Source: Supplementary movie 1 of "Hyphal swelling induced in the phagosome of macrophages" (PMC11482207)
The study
The authors mix the fungus Candida albicans, which can grow as yeast cells or as filaments, with thioglycollate-elicited peritoneal macrophages from C57BL/6 mice, at one yeast cell per macrophage, and use live imaging to follow the interaction between the two.

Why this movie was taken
It is the long 3D recording of the interaction. The fungus expresses GFP from the ACT1 promoter (green, fungal cytoplasm). Macrophages were pre-stained with LysoTracker Red (red, acidic compartments); the rest of the macrophage is not labelled. It is a single view, a 3D opacity rendering of spinning-disk z-stacks (0.5 µm steps) taken every 10 min at 37 °C and 5% CO2. The printed clock (h:min:s) runs from 00:20:00 to 08:30:00; about 50 distinct time points are each repeated over several video frames. No scale bar is visible in the first and last frames.

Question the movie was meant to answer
How do the position, shape and growth of the fungal cells, and the green and red signals, change over time in the presence of macrophages?

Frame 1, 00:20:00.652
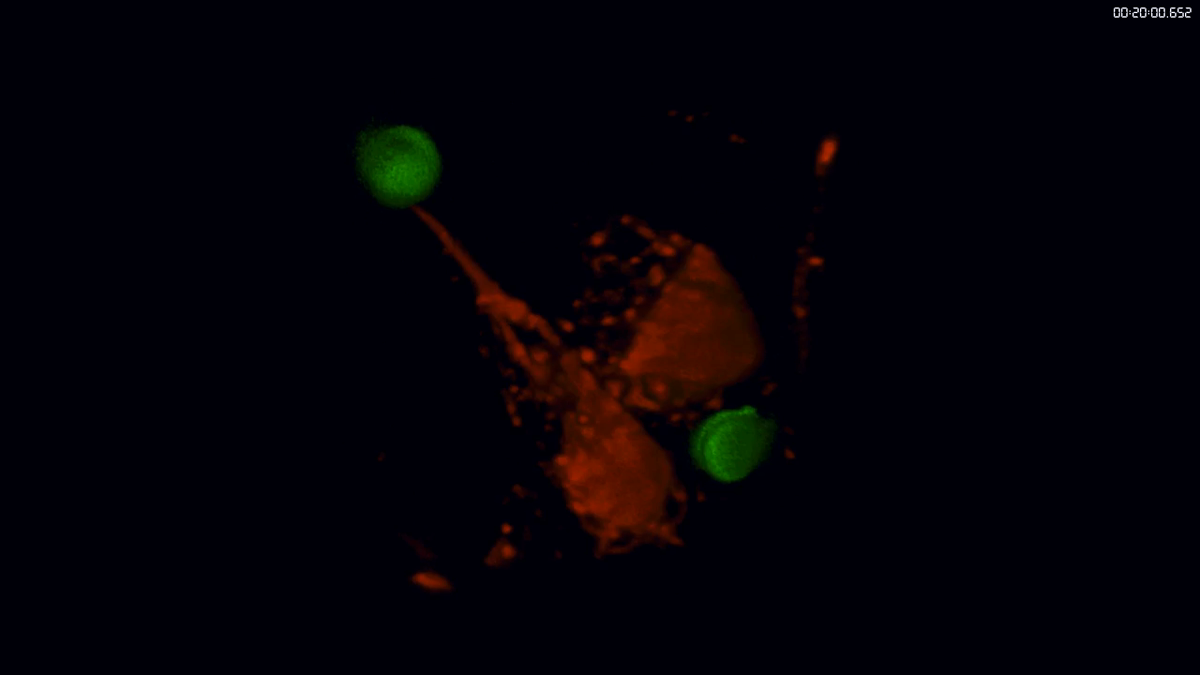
Two opponents share this field: *Candida albicans*, whose cytoplasm is filled with GFP made from the ACT1 promoter, and elicited peritoneal macrophages, of which LysoTracker shows mainly the acidic compartments. In other work, macrophages recognise β-glucans and mannans in the yeast wall, engulf the cell, and fuse lysosomes with the phagosome to acidify and digest it. *Candida* can respond by switching from budding to hyphal growth, which stretches the phagosome and can rupture the macrophage. The recording tests which side prevails: whether the yeast are taken up, lose their GFP, or grow out as filaments, and what happens to the macrophages' acidic compartments.

At 20 minutes both fungal cells are still round yeast with GFP throughout, so neither has formed a filament. One bears a small bump, possibly an early bud or germ tube. The macrophages, probably two judging by the two large LysoTracker-stained bodies, hold many separate acidic vesicles. One extends a long, stained process that ends at the distant yeast, suggesting contact or capture; the other yeast lies close beside both cell bodies. No LysoTracker ring surrounds either yeast, so there is no sign of an acidified phagosome. Because the macrophage membrane is unlabelled, engulfment without acidification cannot be excluded.

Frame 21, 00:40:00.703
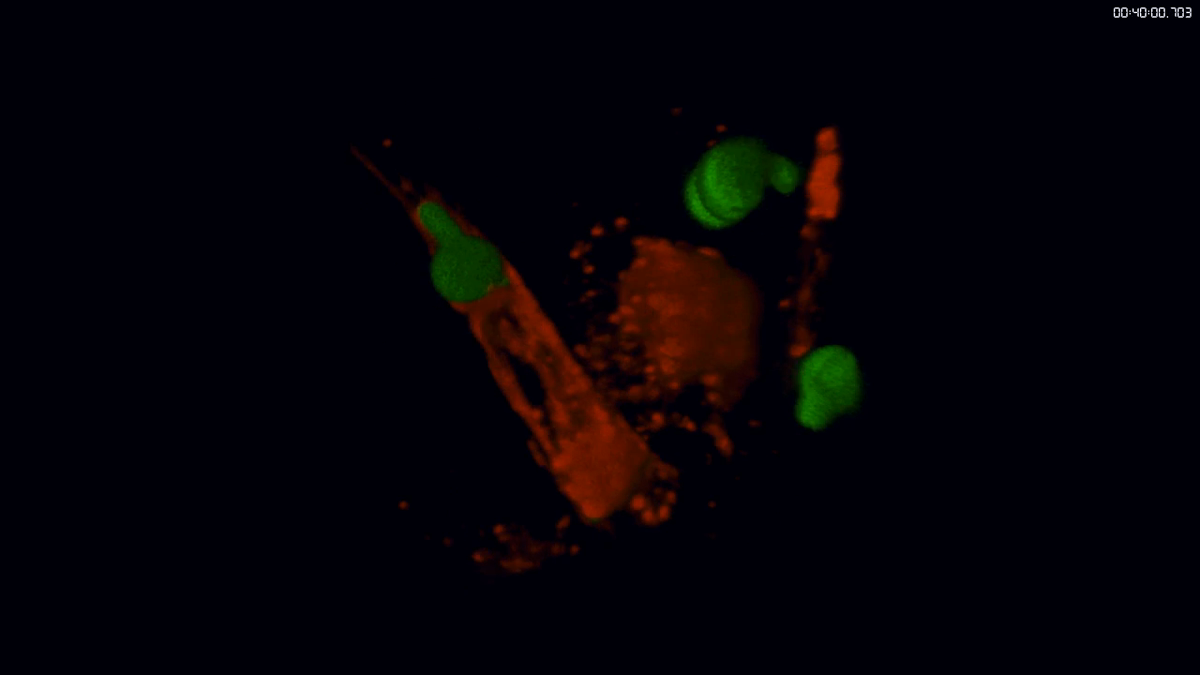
The fungi are starting polarised growth, and one macrophage has probably taken up a yeast. Three *Candida* cells are now present, at least one having drifted or been carried into view, and each bears an outgrowth. The parallel-sided one on the cell at the elongated macrophage looks like a germ tube; the rounder ones could be buds. Hyphal induction at 37 °C, helped by CO2, would direct secretion and wall synthesis to one site.

The macrophage's process has broadened into long LysoTracker-stained strands that flank this yeast, consistent with acidic vesicles moving toward an engulfed cell. No complete acidic ring is visible, and GFP persists, so phagosome acidification and killing are not shown. The distant yeast was apart from the process tip at 30 minutes, so the earlier apparent contact was not stable capture; whether it is the cell now held is uncertain. Acidic compartments have also accumulated in the separate thin process, near another fungal outgrowth, but without visible uptake.

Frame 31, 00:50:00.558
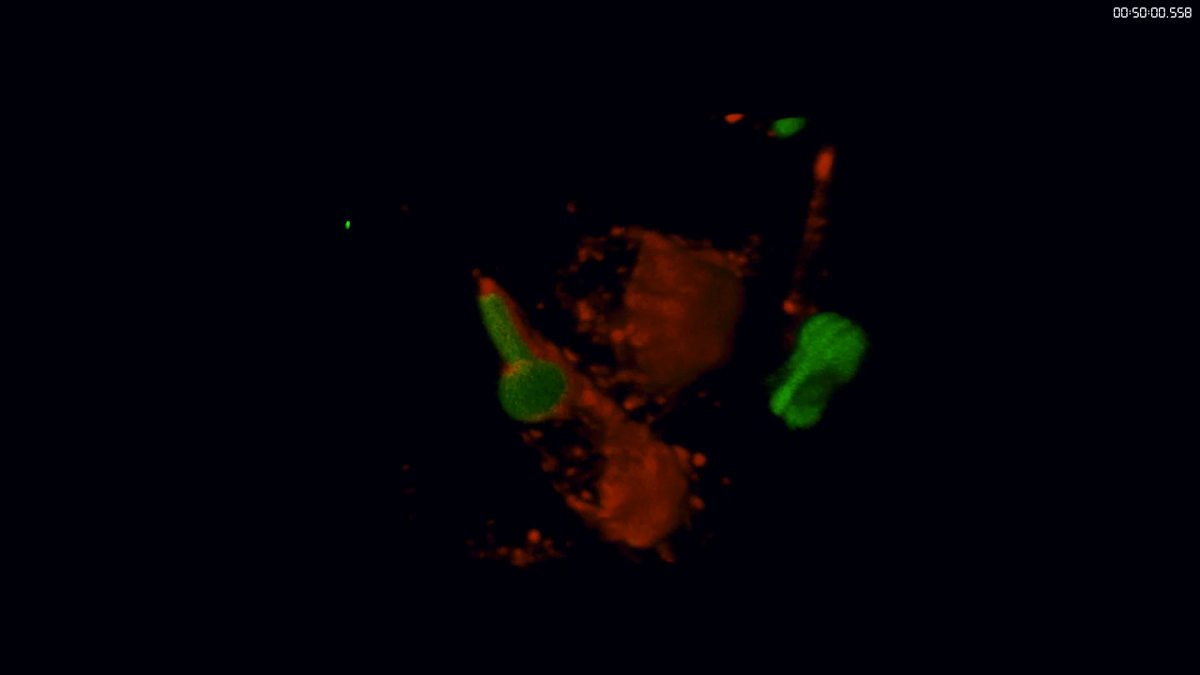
The macrophage is hauling its *Candida* cell inward while the fungus keeps growing. The stained process has shortened, bringing the yeast more than one yeast diameter closer to the cell body. This coordinated movement strengthens the case for uptake, and phagosomes are known to travel inward along microtubules, though retraction with a firmly attached yeast would look similar.

LysoTracker now caps the germ tube's tip and partly edges its neck and the mother cell, suggesting that acidic vesicles are gathering at, and perhaps fusing with, a phagosome. The covering is incomplete. The germ tube has nevertheless lengthened from about half to nearly a full mother-cell diameter, and its GFP persists, so this contact has not stopped polarised growth.

Beside the thin process, another fungus has also extended its outgrowth, now apparently two-lobed, without visible acidic enclosure. The third has shrunk to a sliver of GFP, more likely because it left the imaged volume than because it was killed.

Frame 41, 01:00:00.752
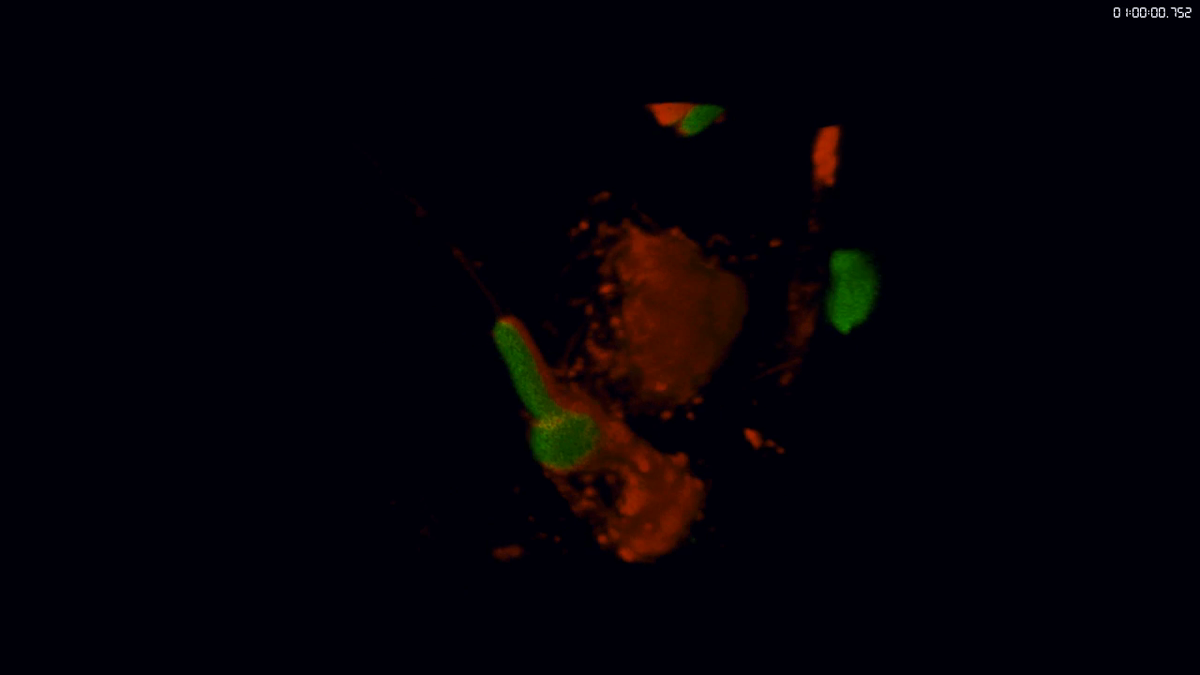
The macrophage keeps drawing its *Candida* cell inward, and the fungus keeps elongating as it travels. The mother yeast now sits against the macrophage body, while its germ tube has grown from about one to one and a half mother-cell diameters. Sustained tip growth and GFP show that the fungus is still active.

LysoTracker now forms a more continuous sheath along one side of the germ tube, over its tip and around part of the mother cell. This strengthens the case for a phagosome receiving acidic compartments, but the other side of the tube remains largely unstained. The faint thread beyond the tip may be a retraction fibre left as the macrophage pulled back.

The fungus by the thin process has shifted and looks shorter without its lobes, probably through rotation or partial exit from the volume, so the earlier two-lobed reading is uncertain. Its movement away from the process's near end argues against firm capture. The third fungus, probably the earlier sliver, now abuts a large acidic body cut off by the volume edge, perhaps another macrophage.

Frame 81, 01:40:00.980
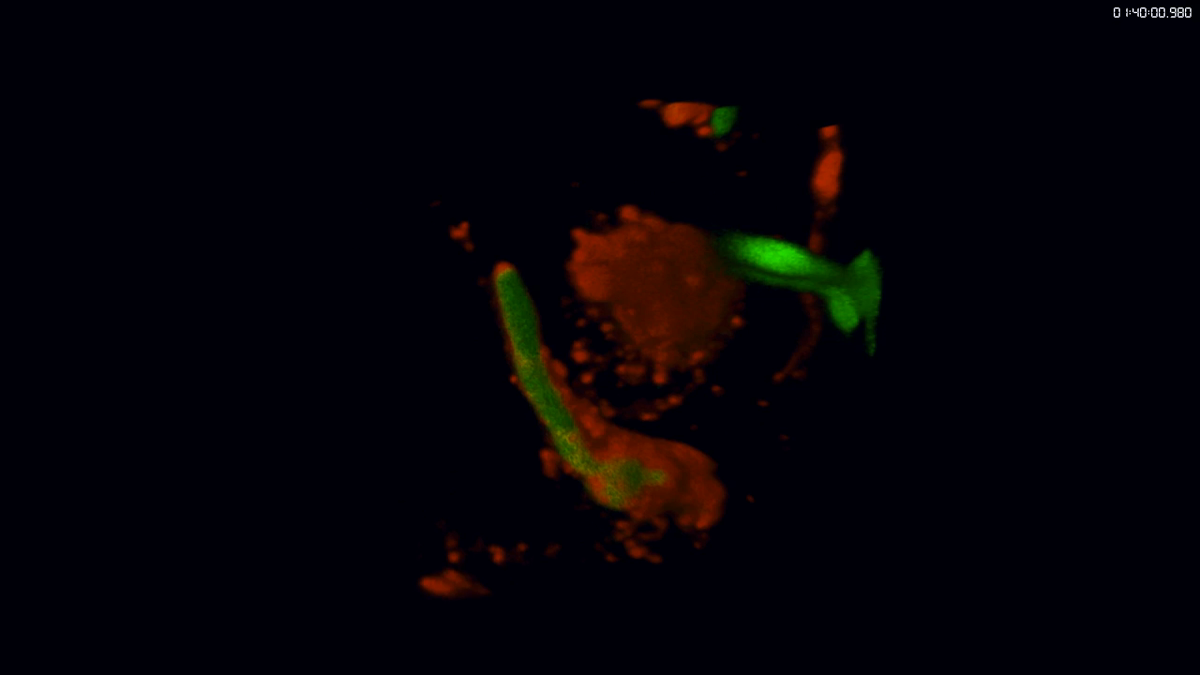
The macrophage finishes hauling its *Candida* early in this interval, and hyphal growth then dominates. The mother yeast first moves into the LysoTracker-stained body, carrying the tip inward. The mother then largely stays put while the tip advances outward, and the tube roughly doubles to over three mother-cell diameters. Acidic compartments now overlie the mother and cap the moving tip, supporting uptake into a phagosome that stretches with the hypha, though a sealed membrane is not shown. GFP persists and no rupture is evident, so acidification has not stopped growth. The mother also has a small second outgrowth that barely lengthens, perhaps because secretion favours the leading tip.

Acidic spots persist beyond the tip, so the earlier thread may be a living macrophage process rather than a retraction fibre.

Another fungus suddenly shows a long filament reaching the larger macrophage. Such a jump within ten minutes suggests a hypha grown elsewhere swung into the imaged volume. It has no acidic sheath, so contact is possible but uptake is not shown.

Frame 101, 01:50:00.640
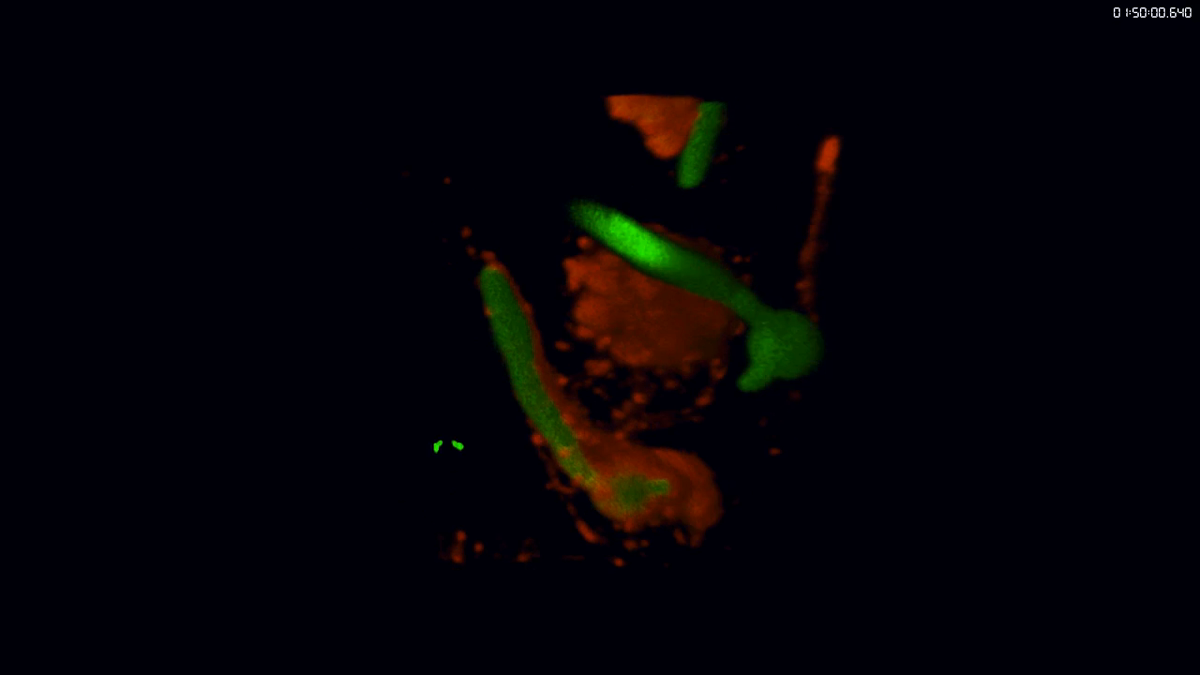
All three fungi now show a filament, so the hyphal programme is running whether or not a cell is visibly wrapped in acidic compartments. The cell beside the larger macrophage shows a complete round mother, a short second outgrowth and a hypha of nearly three mother diameters lying across the macrophage. Mother and hypha moved together, and the gain in visible length exceeds plausible tip growth in ten minutes, supporting the earlier reading that it swung into the volume. It still lacks a LysoTracker sheath, so it appears to lie on the macrophage rather than inside an acidified phagosome.

The enclosed hypha lengthens only slightly as its tip swings outward. Its mother stays within the acidic body, but the tip cap has become a one-sided edge, perhaps because vesicles moved or stretching thinned the acidic compartment. Persistent GFP argues against killing.

The third fungus and its adjoining acidic body enter further into view together, suggesting attachment.

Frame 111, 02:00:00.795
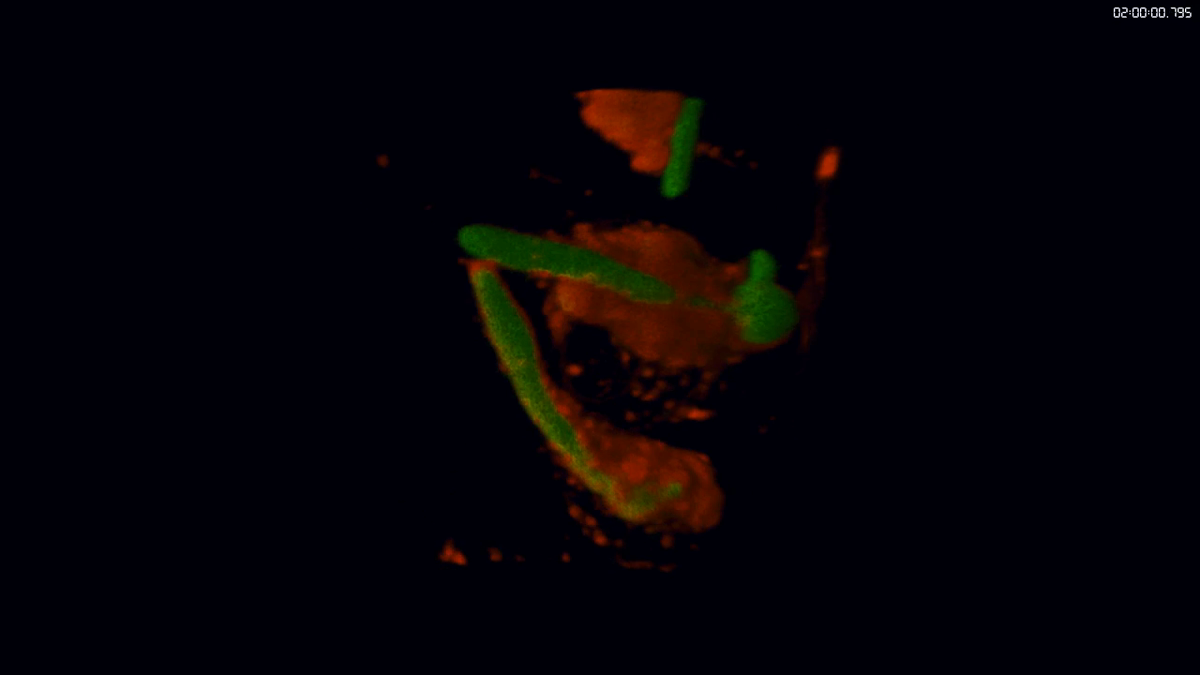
The larger macrophage is probably now engulfing the fungus that lay across it. This *Candida* has rolled, its short outgrowth swinging to the opposite side of the mother, and its hypha has settled against the acidic body. LysoTracker now runs along one side of the hypha, covers the neck almost completely and edges the mother. This fits actin-driven wrapping followed by delivery of acidic vesicles, although the far hyphal end remains largely bare and a macrophage folding over the neck would look similar. The earlier "lies on the macrophage" reading therefore no longer holds. Its visible length rises by nearly one mother diameter, probably through growth plus a flatter orientation. Loss of the bright GFP patch most likely reflects changed depth, not killing.

The first enclosed hypha barely lengthens, while acidic signal now lines both its sides and veils more of its mother, so the thinned sheath was not lasting. The third filament again moves with its acidic body, supporting attachment.

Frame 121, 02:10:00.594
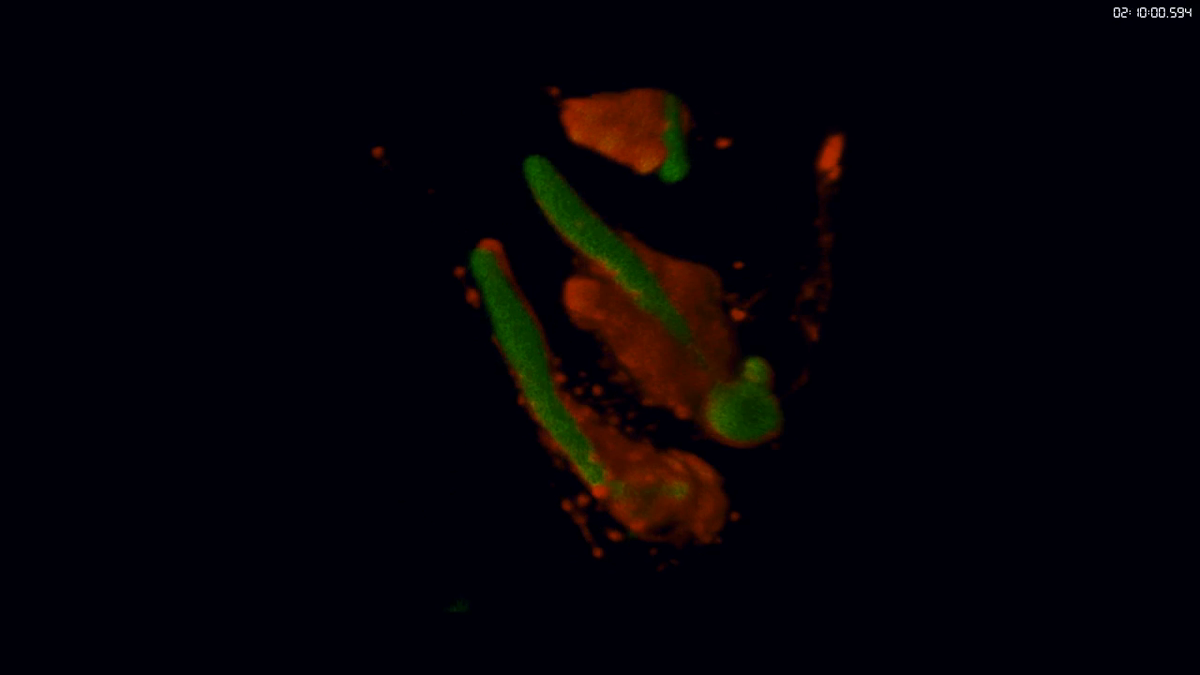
The larger macrophage and its *Candida* have turned together by roughly 35°. Mother and hyphal tip swung in opposite directions around the acidic body, which stretched along the new axis. This coupled movement fits a macrophage reorienting firmly held cargo, probably through its actomyosin cortex and microtubules, though passive turning of the pair is possible. LysoTracker now rims the mother's outer edge, veils its short outgrowth and traces one flank of the hypha farther toward the tip, strengthening the case for engulfment. The tip itself stays bare. Visible length barely changes, so most of the earlier jump probably reflected orientation.

The first enclosed hypha also gains little length. An acidic compartment sits beside its tip, and its mother is more hidden within the stained body. GFP there is fainter, but overlying acidic compartments could explain that as well as fungal damage could.

Around the third filament, acidic signal now partly covers the shaft and appears on both sides, suggesting that wrapping has begun there too.

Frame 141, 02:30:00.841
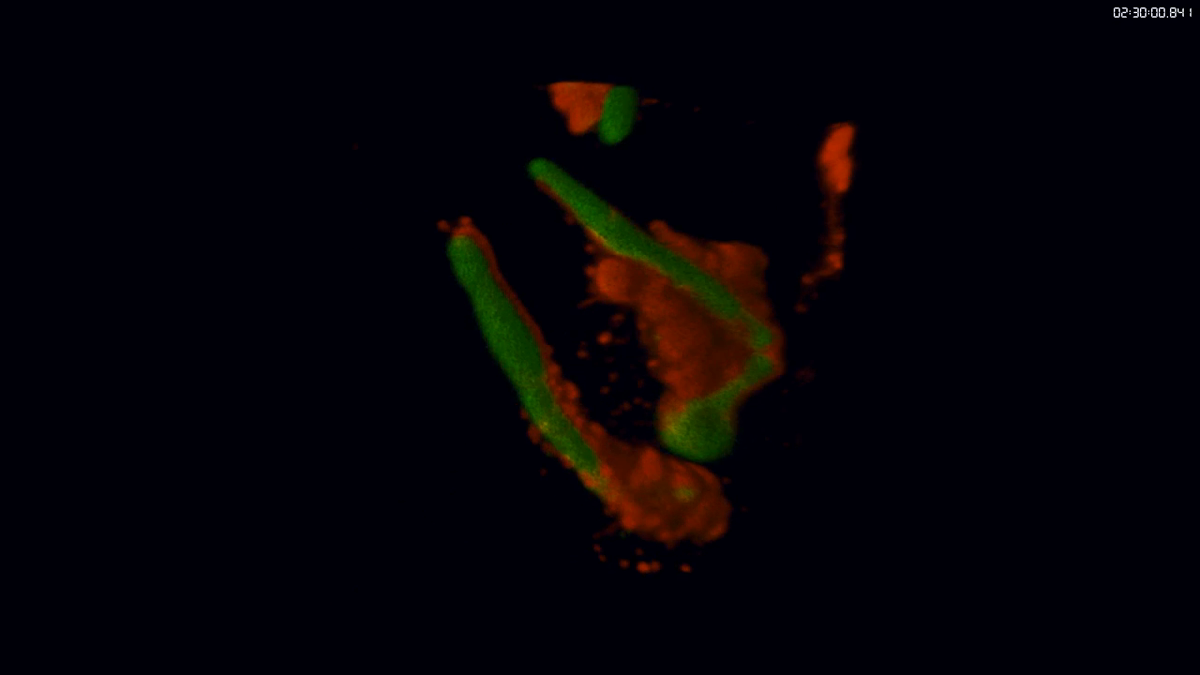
The larger macrophage appears to be folding its *Candida* hypha. The mother first moves along the acidic body. The formerly straight filament then shows a sharp kink near its base, with roughly a right angle between the long shaft and the piece leading to the mother. LysoTracker hugs the outside of the bend, and the macrophage body fills its inner angle, placing the bend where the cell could apply force. In other work, macrophages fold hyphae using actomyosin and integrin-mediated grip, often at septa. The GFP gap at the kink could be a septum, pinched cytoplasm, damage or overlying acidic material. GFP on both sides shows no leakage or death. The basal piece could instead be the short second outgrowth overlapping the shaft, but it would have had to lengthen unusually fast.

The first enclosed hypha lengthens only slightly and does not fold, although acidic signal now runs along one flank to its tip. The third filament and its acidic body shorten together, probably by leaving the volume.

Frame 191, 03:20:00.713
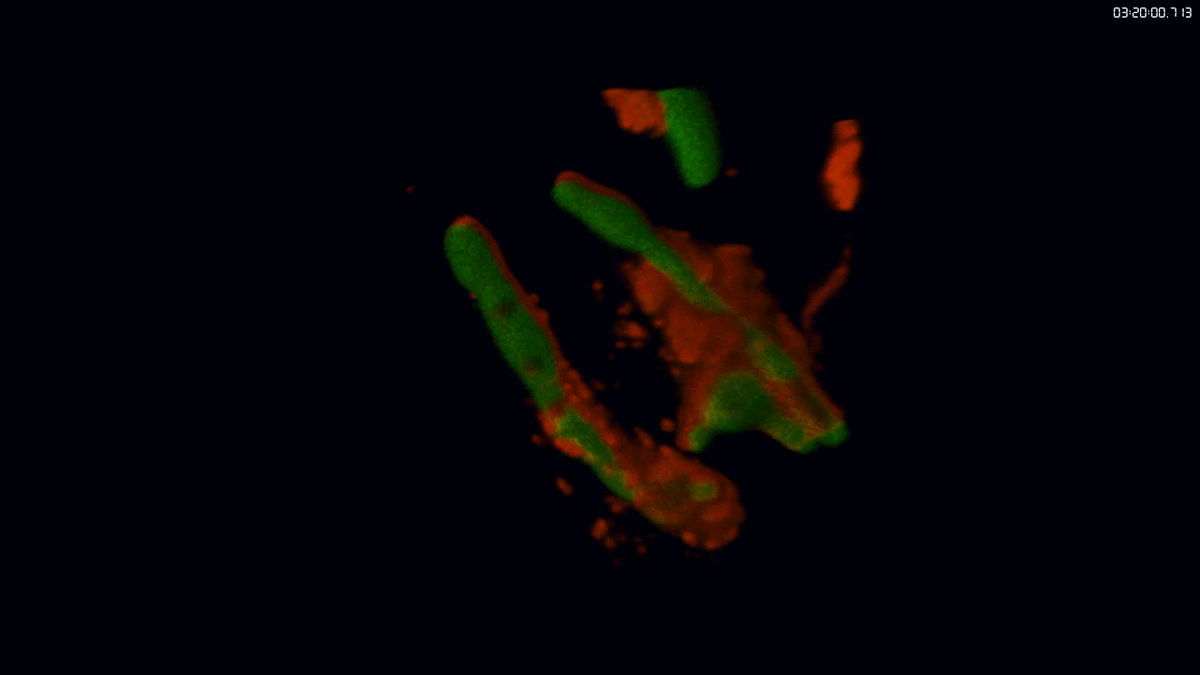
The larger macrophage tightens the fold in its *Candida* hypha and holds it. The roughly right-angled bend halves within about ten minutes, then closes more slowly to near 30°, bringing the mother beside its own shaft. Sustained closure fits active actomyosin force. The short second outgrowth is visible separately on the mother, so the bent piece is the hypha's base, not that outgrowth. GFP in the basal shaft fades and later returns, suggesting masking by acidic compartments rather than lasting leakage. Folding has not killed the fungus: the shaft beyond the bend lengthens, though LysoTracker now edges its once-bare tip.

The first enclosed hypha barely advances beneath its acidic edge, but develops persistent GFP-free holes, probably vacuoles. A narrow GFP gap nearer its mother, now flanked by acidic compartments, could mark a septum or the start of constriction. The third filament lengthens in view while its acidic body does not, through growth or sliding into the volume.

